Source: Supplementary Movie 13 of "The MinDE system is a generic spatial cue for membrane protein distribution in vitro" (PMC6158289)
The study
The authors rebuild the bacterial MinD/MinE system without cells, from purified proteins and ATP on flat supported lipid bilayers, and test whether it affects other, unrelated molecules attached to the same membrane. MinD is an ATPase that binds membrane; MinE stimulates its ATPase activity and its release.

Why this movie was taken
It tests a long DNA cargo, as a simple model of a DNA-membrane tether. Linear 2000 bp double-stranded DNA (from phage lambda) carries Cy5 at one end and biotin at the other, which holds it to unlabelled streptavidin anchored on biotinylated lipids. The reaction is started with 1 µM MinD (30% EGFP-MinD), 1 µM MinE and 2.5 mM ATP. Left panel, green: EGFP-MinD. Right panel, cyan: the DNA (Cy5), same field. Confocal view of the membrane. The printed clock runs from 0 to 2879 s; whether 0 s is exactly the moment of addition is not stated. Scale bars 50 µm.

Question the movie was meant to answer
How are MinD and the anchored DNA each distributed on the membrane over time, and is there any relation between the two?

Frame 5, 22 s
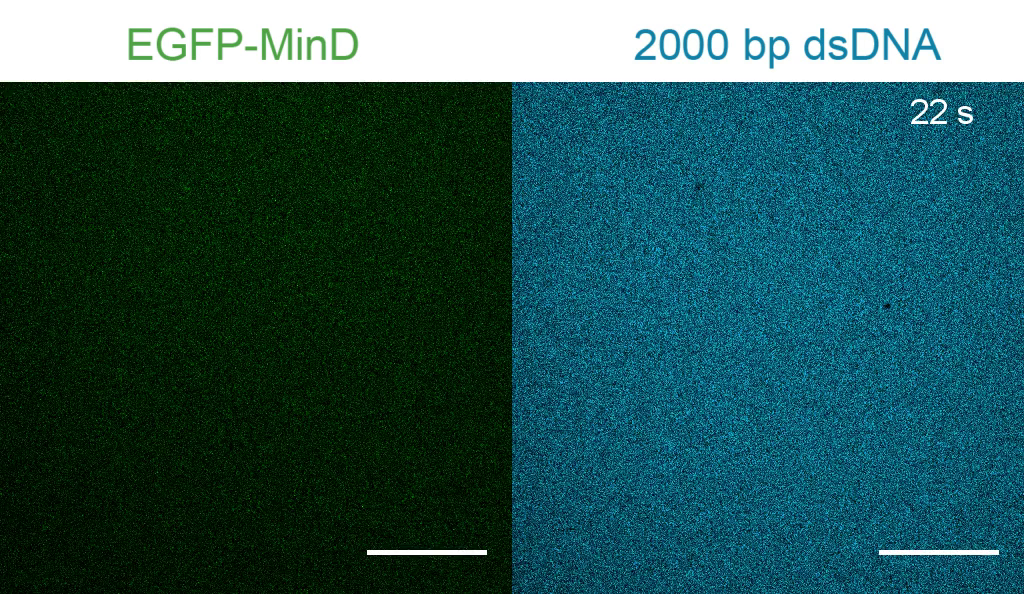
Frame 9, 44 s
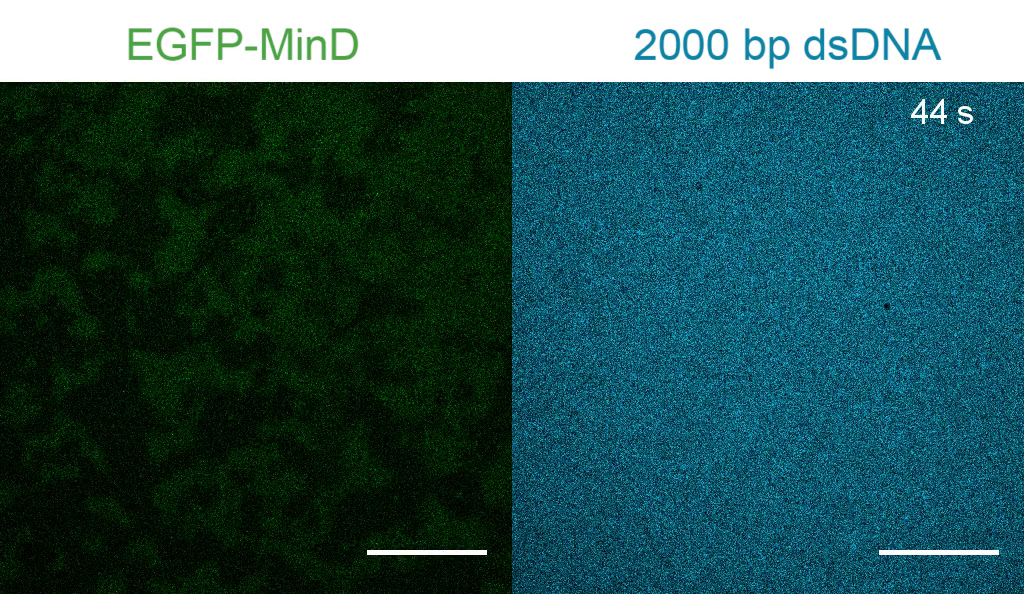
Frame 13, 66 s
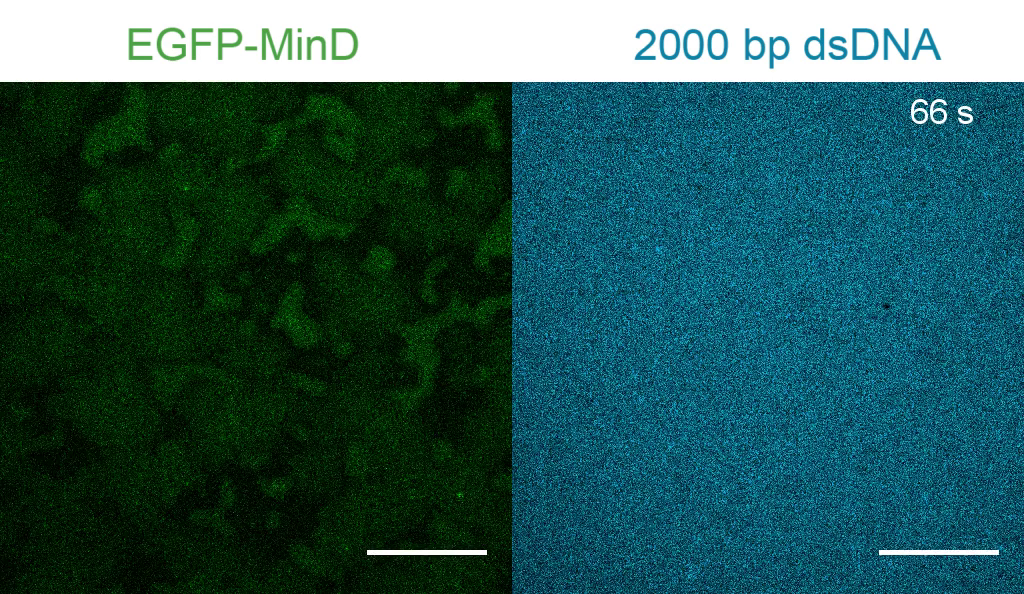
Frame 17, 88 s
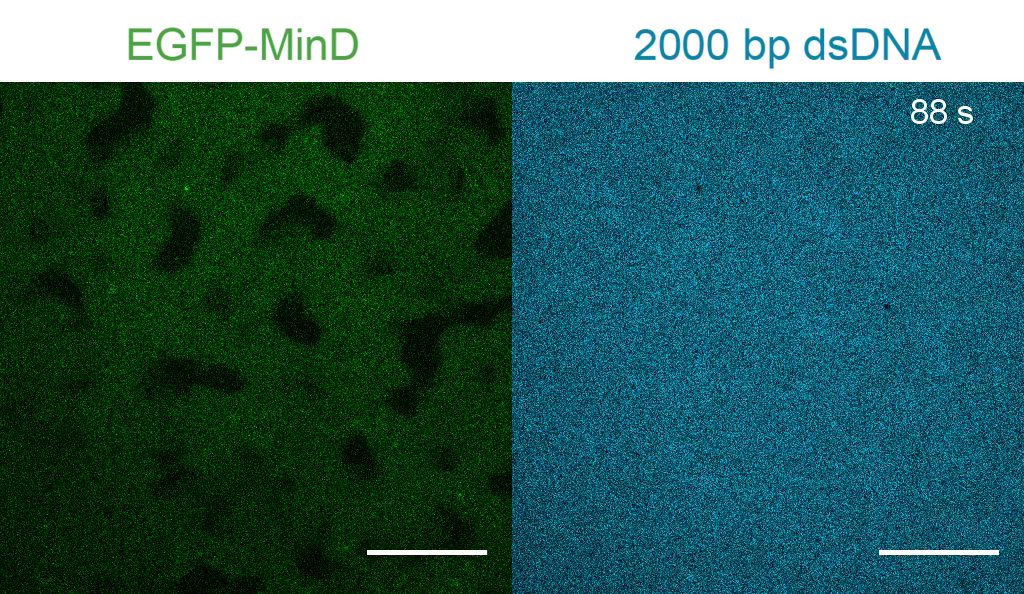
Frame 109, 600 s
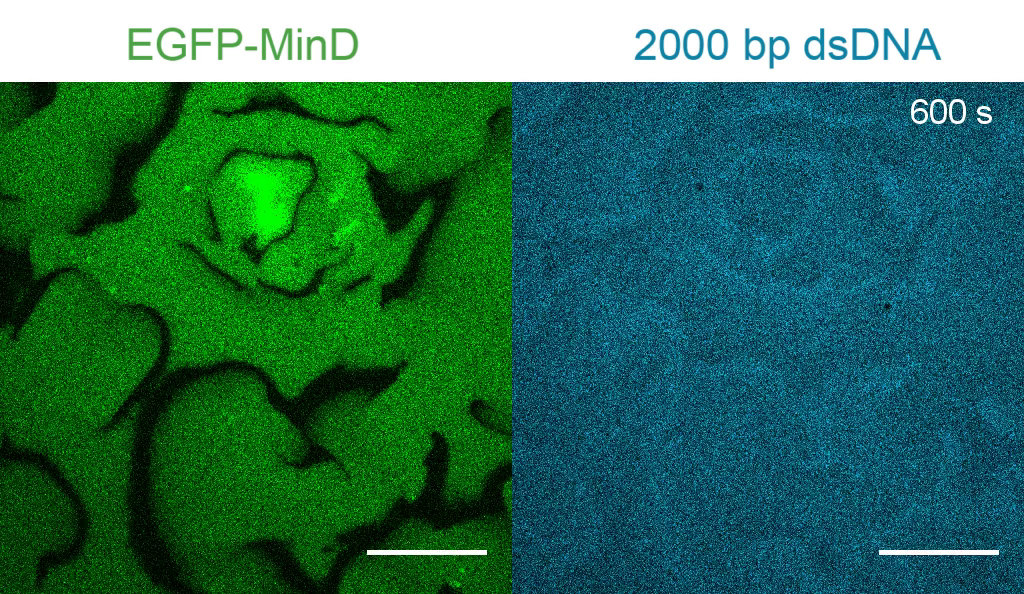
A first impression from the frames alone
One small fixed defect excludes DNA, holds MinD and repeatedly pins the tips of MinD waves. Seen in frames: the DNA-poor speck that becomes clear near 22 s lies at the same membrane point as a MinD speck visible from about 77 s, well before the dense patch arrives at about 222 s. From about 1067 s, MinD-rich lobes repeatedly taper to a point that ends on this speck (frames 193, 208, 223, 237, 326, 341 and 371), with MinD-poor membrane on both sides. The notes give the dense patch as the obstacle. These frames suggest that a spot near the resolution limit also anchors wave geometry across many cycles. Inference: a bilayer defect or stuck aggregate that MinE clears poorly could act as a seed or no-flux point where fronts attach. Alternative: fronts bent by the larger patch happen to end near the speck.

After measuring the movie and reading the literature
MinD-rich speck clears late; pinning not shown
One small fixed spot on an artificial membrane carries extra MinD and little DNA and lets go of MinD about five seconds late in 17 of 23 wave passages, but wave tips gather at least as often at a plain spot nearby, so it is not shown to pin the waves.

Pinning was the main claim, and it did not hold up. Lobe tips do end on the speck in several cycles, and its tip count beats all 36 brightness-matched control points at the same distance from the dense patch (13 episodes against a mean of 6.7). But a finer local map shows 19 tip frames at the speck and 24 at a point 26 px away that is not among the detected specks. Masking the speck's own light removes the excess. Front edges linger near the speck more than at any of 105 controls (254 against 174 ± 29 frames), yet the peak lies 9-10 px, about 4 µm, to one side, on a ridge that skirts the dense patch, and at that peak tips are rare (3 frames). The excess is absent before frame 190. Bright specks B, C and G show none, and in the 300 bp DNA movie only 3 of 25 do. The controls are neighbours under the same waves, so they are not independent. A causal test, adding or removing a speck, cannot be made from these movies.

The speck itself is real: a fixed spot with nearly twice the surrounding MinD and half the DNA signal. DNA is low in the first frames, so MinD did not expel it. MinD is clearly in excess from frame 11, before the dense patch.

It does not hold MinD for good. Nearly every cycle empties it. It empties late: in 17 of 23 passages, by a median of 0.85 frame, about 4.7 s, more than any of 57 synthetic specks. In 6 of 23 it empties early, and the mean is 0.49 frame. MinD-bright specks in the 300 bp DNA movie are also late, by about 1 s: 21 of 22, with 20 of 22 above the synthetic 95th percentile. The streptavidin movie gives only 4 of 38 above that level, and the main movie 16 of 39, with two strong specks early. So late clearing is shown for this speck and for one movie's specks, not as a general rule.

The likely picture is a small patch of altered membrane that binds extra MinD and loses it late, lying by chance or through a shared cause beside a boundary set by the dense patch. Its composition and the reason for late release are untested; no lipid dye was imaged.

Fig. 6c and Supplementary Fig. 8g show this field and do not mark the speck. The paper already reports waves coupling across immobile obstacles. Only the late release at micrometre specks is left as new, and it is a small point.

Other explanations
(a) The speck helps to fix the bend in the boundary, about 15%. For: 0 of 36 tip controls and 0 of 105 residence controls reach A. Against: peaks are off A, another site without a detected speck has more tips, bright specks B, C and G show no excess residence (125, 121, 102 v local 142, 110, 125), and only 3 of 25 do in Movie 12. Needed and not possible here: removing or making a speck.
(b) The bend and the speck share a cause, such as the edge of a disturbed membrane zone around the patch, about 15%. Untested without a lipid dye.
(c) True no-flux defect, about 5%. Fronts cross A every cycle; the DNA hole F, with normal MinD, has no excess residence (145 v 137).
(d) Brightness or clipping artefact as the whole account of late clearing, about 5%: 0 of 57 synthetic specks in the main movie reach A and Movie 12 specks exceed theirs. Brightness does inflate tip counts.
(e) Non-clearing aggregate: rejected for A, since it empties in nearly every cycle.

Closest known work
Nearest opened: PMC6158289 (source). Same system; it reports waves coupling across, and patterned by, immobile obstacles (FtsZ bundles, streptavidin crystals). What is left as new is only the timing: a micrometre speck that gains extra MinD and releases it seconds late.
PMC6117030 (opened): simulated MinDE waves guided by membrane patch edges, spiral cores at corners; large imposed boundaries, no specks.
PMC7986748 (opened): membrane stacks and aggregates under MinDE, a possible identity for the speck; no pinning in the passages read.
PMC6803595 and PMC5217063 (opened): keyword reading found no defect pinning.
PMC4764807, PMC5434080, PMC8479871 (abstracts only): wave pinning to heterogeneities or curvature in other systems.

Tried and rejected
Whole-frame cross-correlation lag (0, too coarse). First tip detector, dependent on speck brightness and caught by the scale bar. Far-field tip controls in a check: mean 21 frames, 14 of 32 at or above A; set aside because a fixed threshold fails in the dim field and some sit on the scale bar, but they do not support A. Front within 5 px: 2 of 72 ring sites >= A. Outside the patch and away from A, 5 sites have residence >= A. 'MinD-bright specks clear late' as a general rule: rejected for the main movie and Movie 4 as groups; in the main movie delay does not follow MinD contrast (r 0.08), and strong specks at (232,417) and (413,497) clear early. DNA loss and MinD gain as one property: only 38% of 60 DNA-dark specks have MinD excess above 0.05, r -0.43; 17% of 60 MinD-bright specks have DNA below -0.05.

